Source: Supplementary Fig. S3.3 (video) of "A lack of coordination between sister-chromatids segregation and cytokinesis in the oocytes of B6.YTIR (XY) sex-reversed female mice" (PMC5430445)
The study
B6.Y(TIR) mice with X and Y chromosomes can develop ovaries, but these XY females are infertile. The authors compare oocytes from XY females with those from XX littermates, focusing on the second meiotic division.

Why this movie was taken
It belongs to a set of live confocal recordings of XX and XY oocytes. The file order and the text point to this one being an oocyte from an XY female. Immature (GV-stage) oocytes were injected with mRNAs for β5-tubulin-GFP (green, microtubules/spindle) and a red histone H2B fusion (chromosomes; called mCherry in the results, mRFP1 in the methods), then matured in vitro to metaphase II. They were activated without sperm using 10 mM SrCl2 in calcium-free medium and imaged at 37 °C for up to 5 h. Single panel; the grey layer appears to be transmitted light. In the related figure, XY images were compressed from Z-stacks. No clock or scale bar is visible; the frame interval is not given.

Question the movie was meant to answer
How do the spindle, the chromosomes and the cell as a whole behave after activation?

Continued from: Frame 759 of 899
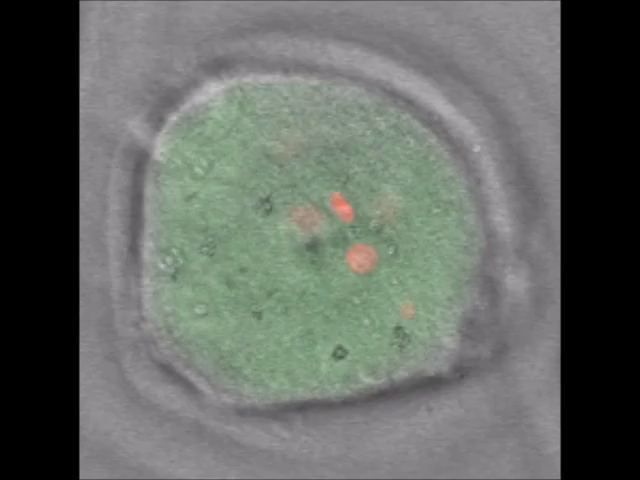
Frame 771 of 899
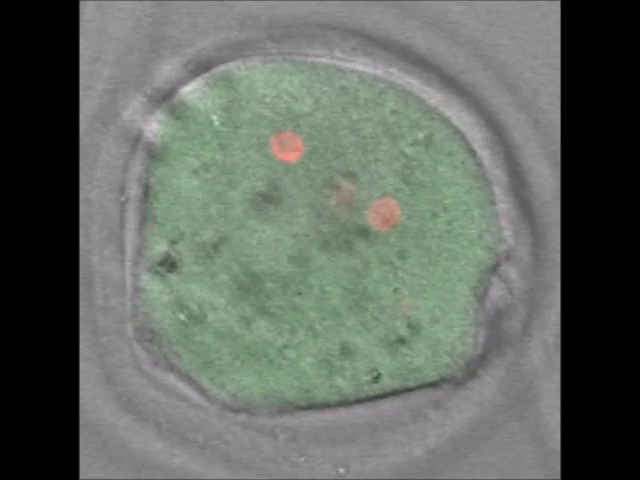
The egg has not visibly moved toward division; this deeper half of the pass shows its small nuclei still maturing. Two round H2B-marked bodies sharpen together, about equal in size and each still only around a tenth of the egg's width. One shows a distinct H2B-poor region set off-centre, with a bright crescent along its opposite edge. The last pass showed a similar crescent in this body, so it is probably a real feature. It would fit a nucleolus precursor pushing chromatin against the envelope, though neither is labelled.

The bodies are not simply staying where they formed: these two, and the stray piece, lie slightly nearer the egg's centre than in the last pass. In mouse zygotes an actin meshwork centres pronuclei (PMC4725770), and something similar could act here, but actin is unlabelled and a change in the egg's shape could also contribute.

The short bar stays a dense, tapered rod until it leaves focus, so its lag persists. The deepest body then begins to appear almost beneath it, a separate group rather than the bar dispersing.

The stray piece is still small and bright at its own level. It fades as the H2B-free notch opens, and with β5-tubulin diffuse, nothing is expelling chromatin.

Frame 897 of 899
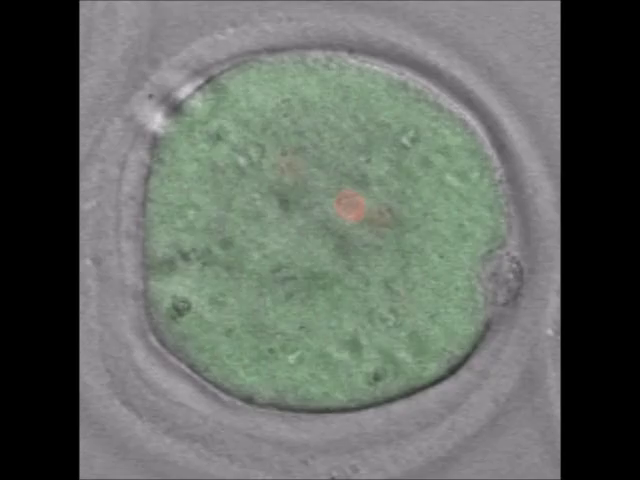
The egg reaches the end of the recording undivided, with its chromatin probably packaged into several small nuclei instead of one pronucleus and a polar body. This last inward pass again finds six interior H2B-marked groups and the stray piece. The deepest body is now clearly round, with a brighter rim and paler interior. The former branched clump still has a dense point on a rounded, looser lobe, and the short bar remains denser than the spheres, so maturation stays uneven.

The H2B-poor region with its bright crescent recurs in the same body in each remaining pass, so it is a lasting feature. A nucleolus precursor remains a plausible cause, but is unlabelled.

The nuclei have gathered toward the egg's centre: the two outer bodies are closer by about a tenth, and the stray piece now lies roughly a fifth of the egg's width from the nearest edge. None has merged. Pronucleus-like centring by actin is a possible cause; the egg's outline has also rounded slightly, which may have shifted them a little. β5-tubulin shows no spindle, and the granular body in the notch lacks H2B. M-phase exit therefore probably proceeded without organised chromosome segregation or second polar body extrusion.

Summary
A normal metaphase II egg answers calcium by degrading cyclin B and securin, separating sister chromatids on a cortical spindle, and extruding one set in a second polar body. This egg started without that geometry: H2B-marked chromosomes formed irregular clumps and a rosette around a rounded, inward β5-tubulin mass (frames 1–39). Stray chromatin near the far cortex carried its own tubulin. The recording is 24 repeated depth passes. By the sixth (frames 141–171) the chromosomes had drawn together from about 37% to 23% of the egg's width, with the spindle still bright. The spindle then faded (173–205) and was almost gone in the next pass, while cytoplasmic tubulin signal rose. The chromosomes scattered again into unequal clumps, spanning about 41% of the egg by frame 277.

From about frame 327 onward these clumps rounded up. Several developed paler interiors and brighter rims, probably as small nuclei assembled, while a bar and the stray piece stayed dense. Late in the movie (about frames 700–897) the bodies and the stray piece drifted toward the egg's centre. The egg ended undivided, with six interior groups. With no clock, real durations are unknown.

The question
The movie answers the question largely. The spindle disassembled (frames 173–239), the chromosomes became several probable small nuclei (frames 327–897), and the cell stayed single, with no furrow or second polar body seen. Another egg of the same set (Fig. S3.1) forms a two-set anaphase, a polar body and one H2B-marked nucleus, so the method can show these events. The granular body in the cortical notch never showed clear H2B, so it is more likely an old polar body remnant.

Sister separation remains unresolved. Groups moved apart as the spindle disappeared, but no two matched sets formed; an irregular chromatid separation between passes cannot be excluded. Nuclear envelopes and CDK1 activity were unlabelled. One egg, of probable XY origin, cannot show that the Y chromosome causes this behaviour, or exclude injection or culture effects. Earlier work did report aberrant metaphase II spindles with misaligned chromosomes in XY oocytes (PMC3391287).

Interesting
First, chromatin groups loosened out of step within one cytoplasm. The largest sphere's mean H2B signal fell by half while its diameter grew by about 15%, whereas the stray piece lost only about a fifth of its signal. Bleaching alone would not explain that difference. Small or late groups may assemble defective envelopes. I am fairly sure of the difference, but not its cause. Lamin B1 and an NLS-fluorescent reporter would test envelope closure and import.

Second, the stray chromatin kept associated tubulin until about frame 229, slightly longer than the main spindle, with tubulin running between two lobes at frame 191. It may have organised a miniature spindle through Ran-GTP, and perhaps separated its chromatids. Confidence is moderate. Dominant-negative Ran, kinetochore staining, and X and Y chromosome painting would test this and identify the chromosomes.

Third, the chromosomes clustered before the spindle fell, and the outer groups then parted when little spindle was left. Chromosomes becoming adhesive at M-phase exit, as Ki-67 allows in other cells (PMC8786303), could explain the clustering, but not the parting. Confidence in the order is high, in the cause low. Labelled kinetochores, poles and actin, imaged faster, would separate late congression, a failed anaphase and actin-driven movement.

